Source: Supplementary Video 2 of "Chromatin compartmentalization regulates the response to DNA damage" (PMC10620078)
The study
The authors use human DIvA cells (derived from U2OS), in which adding hydroxytamoxifen (OHT) sends the AsiSI restriction enzyme to cut the genome at known positions. They study how chromosomes and repair foci are organized after these double-strand breaks, by Hi-C and by microscopy.

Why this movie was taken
It is the second of several live examples of repair foci in DIvA cells expressing 53BP1-GFP, a repair protein that gathers on chromatin around breaks. The single channel is shown in grey: brighter means more 53BP1-GFP. Imaging is super-resolved random illumination microscopy (RIM), shown as a tilted 3D rendering of a small cropped nuclear volume, about 5 x 5 x 2 µm, with X (red), Y (green) and Z (blue) axes in µm. There are 32 frames, one every 40 s, about 21 min in all. No clock is printed; the related figure says filming began 20 min after break induction, but this is not stated for this file. The images were corrected for bleaching and drift.

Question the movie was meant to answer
How do individual 53BP1-GFP foci behave over time, in position, shape, size and number, and in relation to one another?

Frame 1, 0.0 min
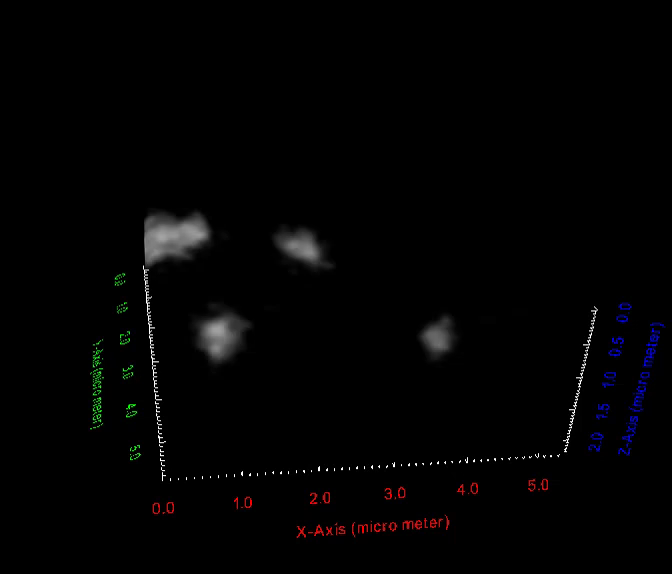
Each bright body here is a stretch of damaged chromatin loaded with 53BP1-GFP, inside the nucleus of a living DIvA cell. Hydroxytamoxifen sends AsiSI into the nucleus to cut known sites. From other work, ATM then phosphorylates H2AX over roughly a megabase around a break, and MDC1, RNF8 and RNF168 add ubiquitin to H2A. 53BP1 binds that ubiquitin mark together with methylated H4K20, oligomerises, and restrains end resection. A focus therefore reports the modified chromatin domain rather than the broken ends themselves, and one focus may hold one break or several. Because chromatin is a mobile polymer and 53BP1 exchanges with a soluble pool, foci could wander, change shape, grow, dissolve, meet or split. The movie tests which of these happens.

The response is already established at the start: four separate foci stand apart, with 53BP1 between them too sparse to show. They differ in size and form. The largest is cut off by the edge of the volume, its nearest neighbour is elongated with a thin extension, a third has two dense peaks within a fainter envelope, and the smallest sits alone about 3 µm from that one. The two peaks probably reflect chromatin subdomains, or perhaps two damaged loci already together; a single frame cannot say which.

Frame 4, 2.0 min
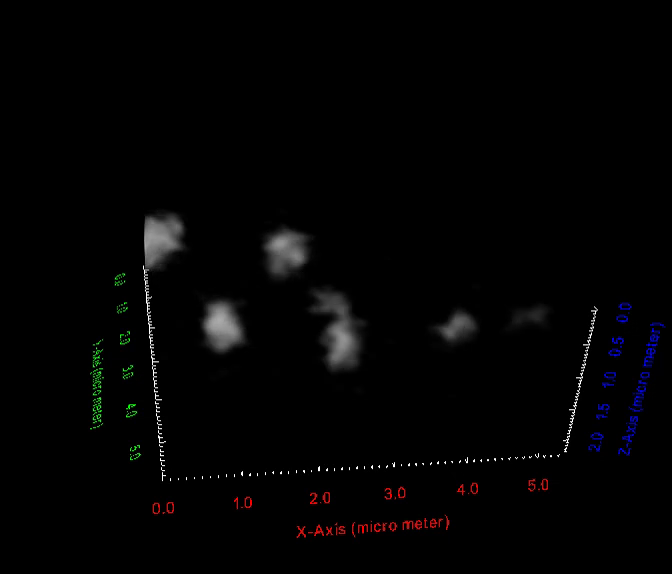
A new repair domain appears where 53BP1 had been too sparse to see. Between the elongated focus and the small lone one, two faint patches show at 0.7 min, strengthen separately, and by 2.0 min form one bright structure with a thinner upper part joined to a denser lower one. Brightening nearly in place suggests 53BP1 loading onto newly ubiquitinated chromatin, with the two patches probably being neighbouring subdomains of one damaged region, or two loci coming together. Chromatin sliding into this thin volume from above or below could look similar.

Not every accumulation lasts: a small spot nearer the front appears at 0.7 min, then fades, either dispersing or leaving the volume. A faint patch gathers beyond the lone focus. The lone focus itself dims by about a third at 0.7 min and jumps roughly 0.25 µm away from its neighbours, which hardly move. That is a sign of chromatin moving independently, since drift of the whole nucleus would have carried all the foci.

The established foci persist but remodel. The elongated one is rounder and lobed within 40 s, and the double-peaked one becomes more compact by 2.0 min, so its peaks were not fixed structures. The largest retreats past the volume's edge, so its apparent shrinkage need not mean loss of 53BP1.

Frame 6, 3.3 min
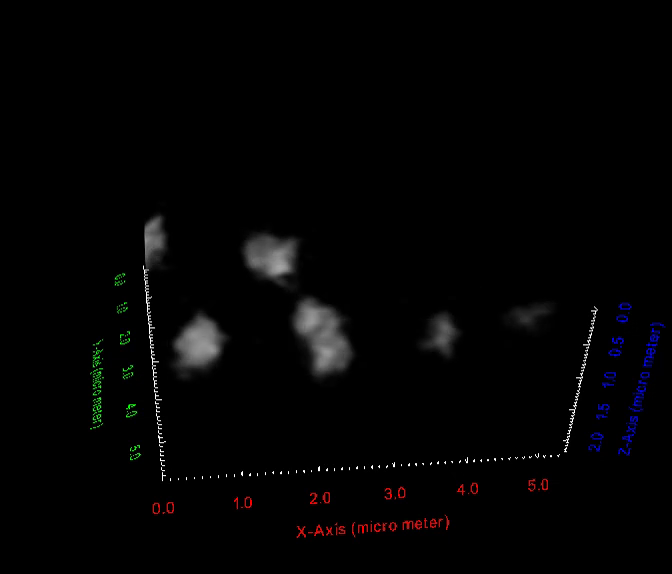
The newest repair domain keeps loading 53BP1 and fills out: its thin upper part becomes a lobe about as bright as the lower one, the two are now broadly joined, and its total signal rises by roughly half from 2.0 to 3.3 min. That fits 53BP1 spreading over neighbouring subdomains, though folding or movement of already marked chromatin could also thicken it.

This domain and the lobed focus behind it come closest at 2.7 min, as the new domain fills toward its neighbour, and the lobed focus then shifts partly away. Wisps of 53BP1 reach into the gap, first from the new domain at 2.7 min, then from the older focus at 3.3 min, but the space between remains nearly dark in this projection. These are probably flexible chromatin at the domain margins; contact or fusion is not shown.

The foci do not move as one block. In the first 40 s the lone focus shifts by about 0.2 µm while the lobed and double-peaked foci stay nearly still; in the next 40 s those two shift 0.2–0.3 µm the same way while the lone focus and the new domain hardly follow. Nuclear movement or residual drift cannot explain such out-of-step moves, so local chromatin motion, with some reshaping, must contribute. The largest slips further out of the volume. The formerly double-peaked focus shows a small satellite at 2.7 min that is no longer separate at 3.3 min, and the lone focus brightens by about half at 2.7 min, then falls back.

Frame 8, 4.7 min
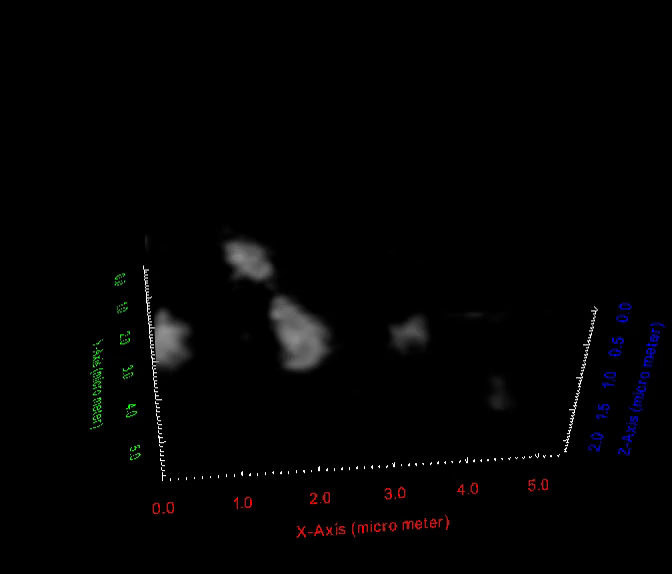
The newest repair domain reorganises its 53BP1-marked chromatin rather than simply adding to it. At 4.0 min its two lobes are drawn out into a slanting, streaked body with a faint patch beneath; by 4.7 min it is a broader, more continuous mass, narrow toward the lobed focus. Flexible subdomains folding together would explain this, although 53BP1 exchange or loading could contribute.

That domain and the lobed focus stay close but do not visibly merge: faint 53BP1 marks the gap at 4.7 min, and their approach has stalled. The main foci shift slightly one way, then together about 0.4–0.5 µm back, as expected from nuclear movement or residual drift. This carries the largest almost entirely out of the volume and cuts off the formerly double-peaked focus, which had briefly formed a side lobe, so neither loss indicates dissolution.

The faint accumulation beyond the lone focus largely disappears, while another weak one gathers nearer the front. Transient loading or movement through the volume could explain either.

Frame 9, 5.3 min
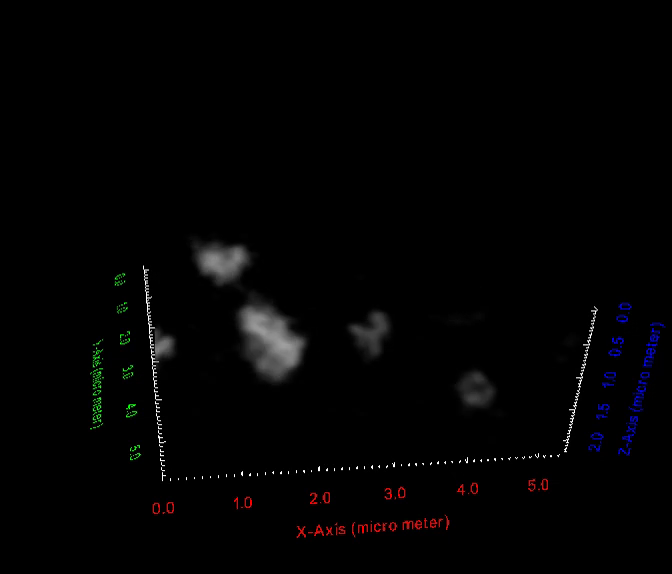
A second young repair domain now gathers 53BP1. The weak accumulation near the front, two faint patches at 4.7 min, becomes a brighter, rounded focus about half a micrometre across with a dimmer centre. As with the earlier new domain, this fits 53BP1 loading onto freshly marked chromatin, though movement up or down into the thin volume remains possible. In other work, 53BP1 nanodomains lie around a central BRCA1-marked resection site (PMC11260465); this could be one such ring, but a chance arrangement of subdomains would look the same.

The larger new domain also grows, by about a quarter in signal. The faint 53BP1 in the gap to the lobed focus behind it persists from 4.7 min as a thin, nearly continuous strand, probably flexible marked chromatin or overlap in projection. Their bodies have not drawn closer, so this is not fusion. Both change internal texture, while the lone focus becomes branched.

All foci again shift the same way, by roughly 0.3–0.5 µm, pushing most of the formerly double-peaked focus out of view, so its loss is not dissolution. The lone focus moves slightly further than its neighbours and so ends about 0.1 µm nearer the larger new domain.

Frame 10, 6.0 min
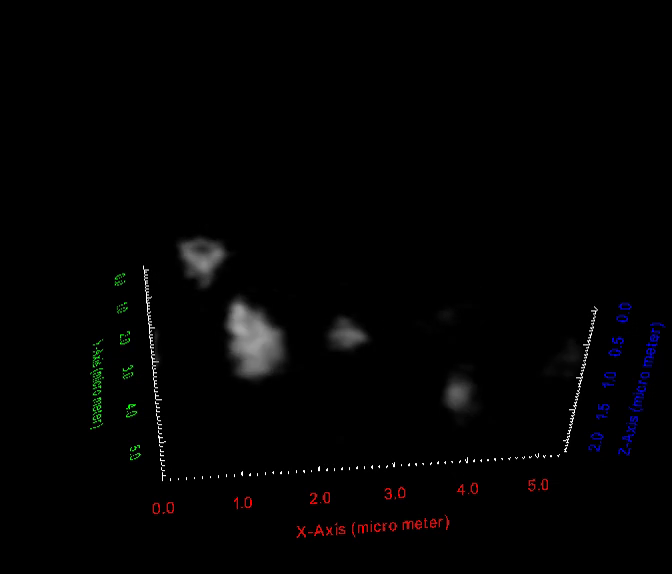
The bridge of 53BP1 between the larger new domain and the lobed focus is no longer visible, while the two bodies stay about as far apart as before. The link was therefore transient, as expected of flexible marked chromatin briefly reaching across or overlapping in projection, and it did not draw the domains together.

The 53BP1-marked chromatin rearranges inside each focus within 40 s. The lobed focus opens into a triangular rim around a dim centre, with a short tail, while the young front focus loses its dim centre and becomes a compact peak with a fainter margin. Ring-like forms thus come and go here, which favours shifting subdomains over a stable ring, although tilting could also hide a hole. The lone focus draws in its branches, and the larger domain redistributes its dense regions without clear growth.

All foci again shift together, by about 0.2–0.3 µm, carrying the formerly double-peaked one almost out of view. Faint 53BP1 strengthens at the opposite edge, perhaps marked chromatin entering the volume.

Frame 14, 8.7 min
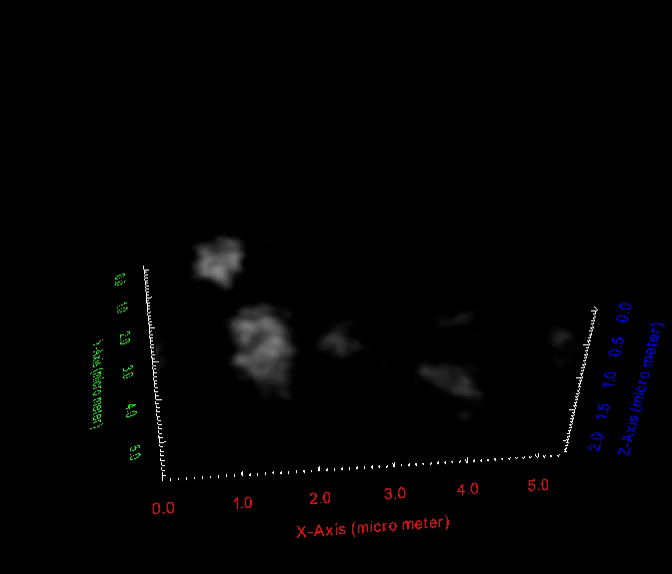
The largest repair domain in view repeatedly refolds its 53BP1-marked chromatin. It bends into an arc, separates by 7.3 min into an upper lobe and a lower body still joined by a waist, then gathers into one mass by 8.0 min. At 8.7 min, dense strands surround dimmer pockets. This reversible change suggests flexible subdomains of connected chromatin moving apart and together, rather than lasting fission or fusion. Its total signal also falls by about a quarter, so some 53BP1 release or movement in depth probably contributes. The lobed focus loses its rim-like form, but the gap between the two stays open.

The two smaller foci weaken far more than their neighbours. The lone focus dims after a compact peak at 6.7 min to under half its signal. The front focus is still gaining at 6.7 min, then stretches out at 8.0 min and becomes a faint streak by 8.7 min. Both may be releasing 53BP1 or moving out of the thin volume. The lobed focus dims at 6.7 min but has recovered fully by 8.7 min, when the small foci are weak, so general signal loss cannot be the whole cause.

At 7.3 min a shared shift brings a bright focus, probably the formerly double-peaked one, back at the edge before it leaves again, supporting displacement rather than dissolution.

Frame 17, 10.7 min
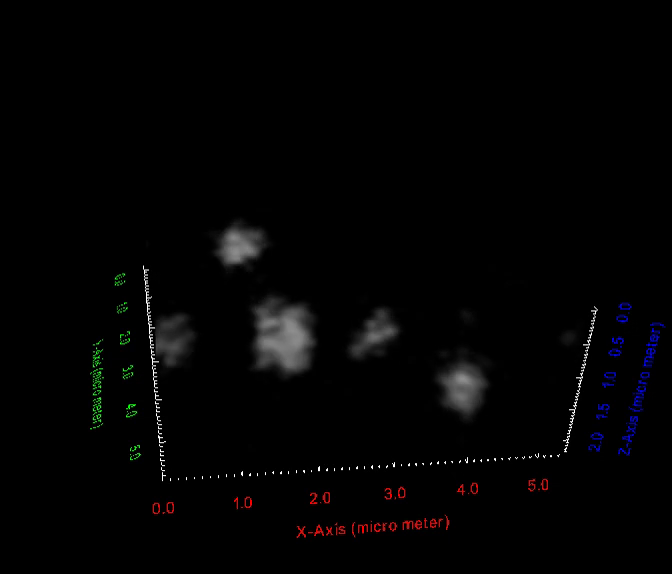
The two weakened repair domains regain 53BP1, so their dimming was not lasting dissolution. The front focus gathers from a faint streak into a brighter body by 9.3 min and a rounded one by 10.7 min. The lone focus passes from a faint, broken ring at 9.3 min to a bar, then a brighter branched form. Renewed 53BP1 binding to chromatin that kept its marks would explain this, as would compaction or return into the thin volume. The lobed focus does not brighten in step, which argues against a purely general signal rise.

The largest domain changes from a slanting, streaked mass into a compact, block-like one without splitting, and its gap to the lobed focus stays open.

Between 10.0 and 10.7 min most foci shift together, bringing the probable double-peaked focus back at the edge. The front focus barely follows sideways, so its spacing to the lone focus shrinks by roughly 0.3 µm. This hints at independent chromatin motion, though reshaping also moves their centres.

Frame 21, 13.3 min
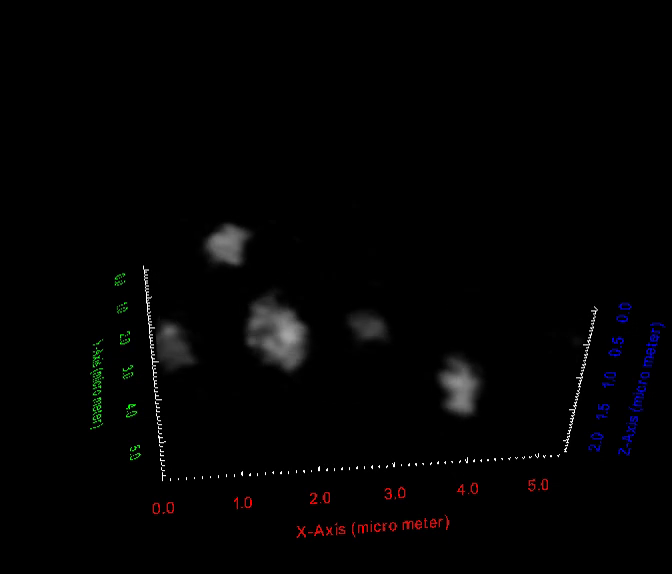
The lone repair domain goes through a second cycle of weakening and recovery. It falls to a faint cross-shaped remnant at 11.3 min, regains a rounded then lobed body by 12.7 min, and is dim again at 13.3 min. Its neighbours do not fade in step, so general signal loss is unlikely. Either 53BP1 binding or compaction fluctuates on chromatin that stays marked, or the domain drifts through the thin volume; final dissolution is not shown.

The other domains keep refolding without lasting growth or division. The largest opens a dim pocket beside a dense spot, tapers into a slanting body, then rounds up. The lobed focus briefly points a tail toward it but draws it back, leaving the gap open. The front focus flattens, then lengthens into two joined parts.

The lone focus also jostles between its neighbours. At 11.3 min it swings toward the largest domain, their centres about 1.0 µm apart, and away from the front focus; by 12.0 min it has swung back to about 1.2 µm. Such a reversal within 40 s suggests confined motion or reshaping rather than directed approach. The edge focus now stays in view, further evidence that it had not dissolved.

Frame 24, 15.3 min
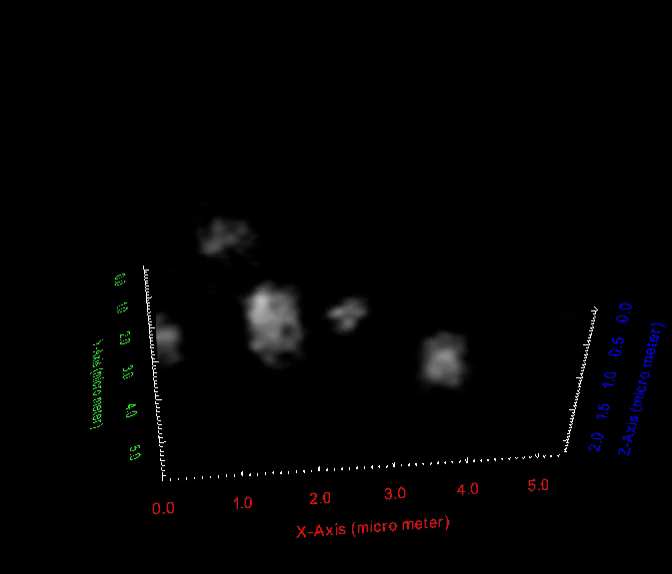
The lone repair domain recovers a third time, first by gaining 53BP1 signal and then by gathering its marked chromatin. At 14.0 min it spreads into faint branches and its total signal rises by about a third; by 15.3 min it contracts into a smaller body with three lobes whose peak is much brighter, while the total rises only modestly further. The first step fits rebinding or return into the thin volume, the second mainly compaction.

The lobed focus instead loosens and dims into an uneven patchwork at 15.3 min, losing about two fifths of its signal, while the largest domain brightens, so the foci still fluctuate out of step. The front focus fuses its two parts back into one body, first wedge-shaped, then rounded with a dense centre, so that apparent division was not fission. The largest domain sends a tapered tail toward the lobed focus at 14.0 min, withdraws it, and opens a small dim pocket.

In the last 40 s the lone focus moves about 0.3 µm closer to the largest domain, more than shared drift explains. This suggests independent chromatin motion, helped by reshaping. A clear gap remains, and the lone focus had come equally near at 8.7 and 11.3 min before moving off, so one step does not show directed approach.

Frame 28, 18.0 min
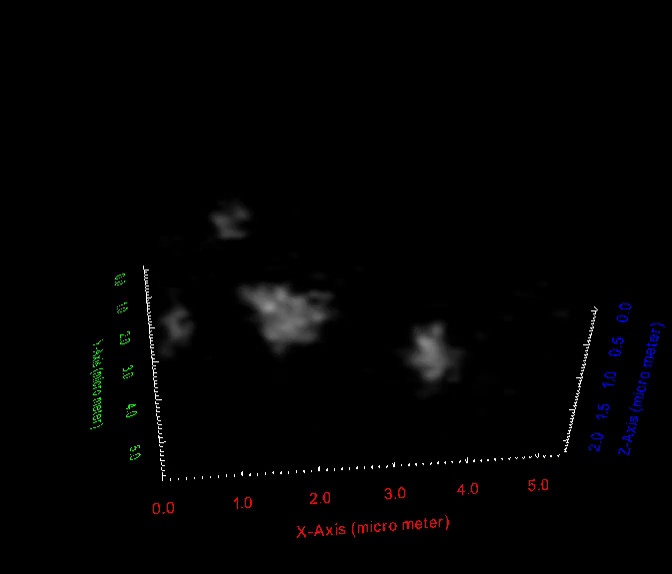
The lone repair domain appears to coalesce with the largest one, the first likely merger in this movie. At 16.0 min it spreads out and at 16.7 min it opens into two arms, with a gap of about 0.3 µm still dark. By 17.3 min no separate focus remains, and the largest domain reaches ragged fingers of 53BP1 into that space. At 18.0 min these have thickened into a body about half again as broad as at 15.3 min. The combined signal at 17.3 and 18.0 min is close to the sum of the two bodies at 16.7 min, as a merger would give. Flexible, marked chromatin probably made contact, perhaps held by 53BP1 oligomers; in other work, damaged domains cluster with ATM's help and 53BP1 foci fuse often and divide rarely (PMC12461648).

The joining itself fell between frames, and the largest domain's own signal varies by a quarter, so fading or exit of the lone focus while its neighbour extended remains possible. The lone focus had come equally near at 8.7 and 11.3 min and swung away within 40 s; here it stayed near through 16.7 min, which makes the loss of separation more meaningful.

The lobed focus stays apart, forming a ring at 16.7 min that soon breaks into faint lobes. Faint beads of 53BP1 extend from the largest domain toward it at 16.7 min without connecting. The front focus alternates between compact and lobed forms without dividing.

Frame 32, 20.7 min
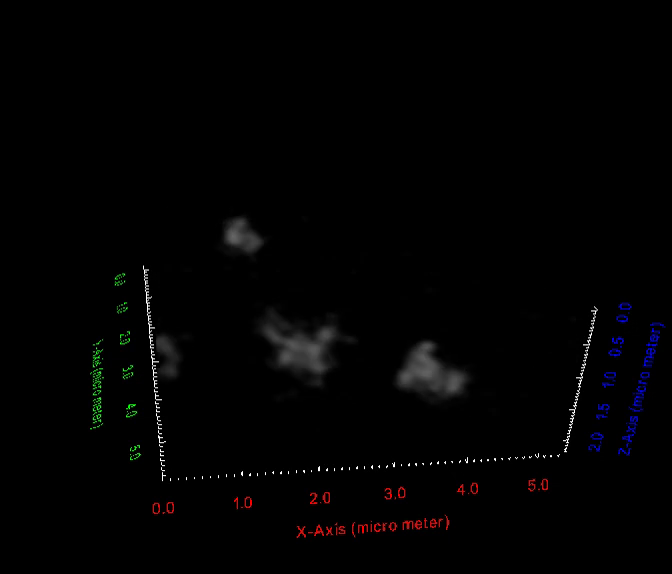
The apparently coalesced domain stays in one piece to the end of the movie, although the lone focus's own chromatin can no longer be traced within it. The domain does not round up like a simple droplet. A notch opens at 18.7 min, leaving two arms joined at the base; these form a slanting body, then a dense centre with dimmer layers at 20.0 min, and finally a dimmer, cross-shaped core with thin arms. Flexible marked chromatin, held together by local contacts, would explain this.

The domain loses about half its 53BP1 signal from 18.0 to 20.7 min. Spreading in the plane of view does not explain this, because its visible area shrinks too, and general fading is unlikely, because the lobed focus brightens meanwhile and the front focus ends about where it began. Release of 53BP1, as when repair or the marks wane, or movement of part of the domain out of the thin volume would fit. Persistence in one piece is therefore only modest support for a merger.

The front focus extends a lobe joined only by a thin neck at 19.3 min, then draws it back into one broad body, so again it does not divide. The lobed focus, still separate, compacts and roughly doubles its signal by 20.0 min. A weak patch at the far edge appears and fades.

Overall, foci here jostle locally and remodel within 40 s, with one likely merger and no lasting split.

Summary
Breaks made by AsiSI lead to chromatin marks that 53BP1 reads, so each focus reports a damaged chromatin domain, not the broken ends themselves. Four foci were present at 0.0 min. A new domain showed as two patches at 0.7 min, was one structure by 2.0 min, then roughly doubled its signal by 6.0 min, becoming the largest fully in view. A second formed near the front at about 4.7–5.3 min.

These domains changed shape in nearly every 40 s interval. They branched, opened dim pockets and recompacted, as expected of flexible chromatin held by local contacts while 53BP1 probably exchanges. Apparent divisions reversed: the largest domain at 7.3–8.0 min, and the front focus at 13.3–15.3 and 19.3–20.7 min. A faint bridge between the largest and lobed foci at 4.7–5.3 min was gone by 6.0 min.

The lone focus dimmed and recovered repeatedly, came within about 1 µm of the largest domain's centre at 8.7 and 11.3 min and swung back, then stayed near from 15.3 min and probably joined it between 16.7 and 17.3 min. The combined body stayed in one piece to 20.7 min but lost about half its signal after 18.0 min. Shared shifts carried edge foci in and out of view.

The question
Partly answered. Individual 53BP1 foci persist for minutes but constantly change shape, size and brightness. They share shifts of up to 0.5 µm and also move relative to one another by 0.2–0.3 µm in 40 s. Their number changes through new appearances (0.7–2.0 and 4.7–5.3 min), one likely coalescence (16.7–18.0 min), and passage across the volume's edge. Being near another focus did not ensure fusion: the lobed focus remained separate despite the bridge, and the lone focus's earlier approaches reversed. No lasting split was seen.

The merger is the main evidence that damaged domains can cluster. The combined signal just afterwards roughly equals the sum of the two bodies, but the joining fell between frames and the lone focus could instead have faded or left. In a companion example of the same study, two foci come to lie side by side in projection and stay so for several minutes with a seam still visible. One small, thin volume without a second marker cannot show how common merging is or what drives it.

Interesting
First, the lone focus weakened and recovered out of step with its neighbours (8.7–15.3 min). 53BP1 occupancy or compaction may fluctuate on chromatin that stays marked. Confidence is low to moderate, because movement in depth could mimic this. Imaging a deeper volume with a tagged, AsiSI-cut locus and measuring total 53BP1 per focus would test it.

Second, the front focus ended closer to the merged domain: their centres were roughly 2.4 µm apart across the view at 13.3 min and 1.7 µm at 20.7 min. It also came about 0.6 µm nearer the lobed focus, so the approach was not selective, and the rest reflects the merged domain's centre shifting as it changed shape. Chance movement of one focus is enough to explain this. Confidence is moderate for the narrowing, low for directed motion. Drift-corrected 3D tracking of many pairs, with and without ATM inhibition, would help.

Third, the merged domain kept arms and notches instead of rounding up, while losing 53BP1 signal. Chromatin tethering may limit droplet-like relaxation. Confidence is moderate for the shape, low for the cause. Comparing oligomerisation-deficient 53BP1 and labelling the underlying loci would test this.

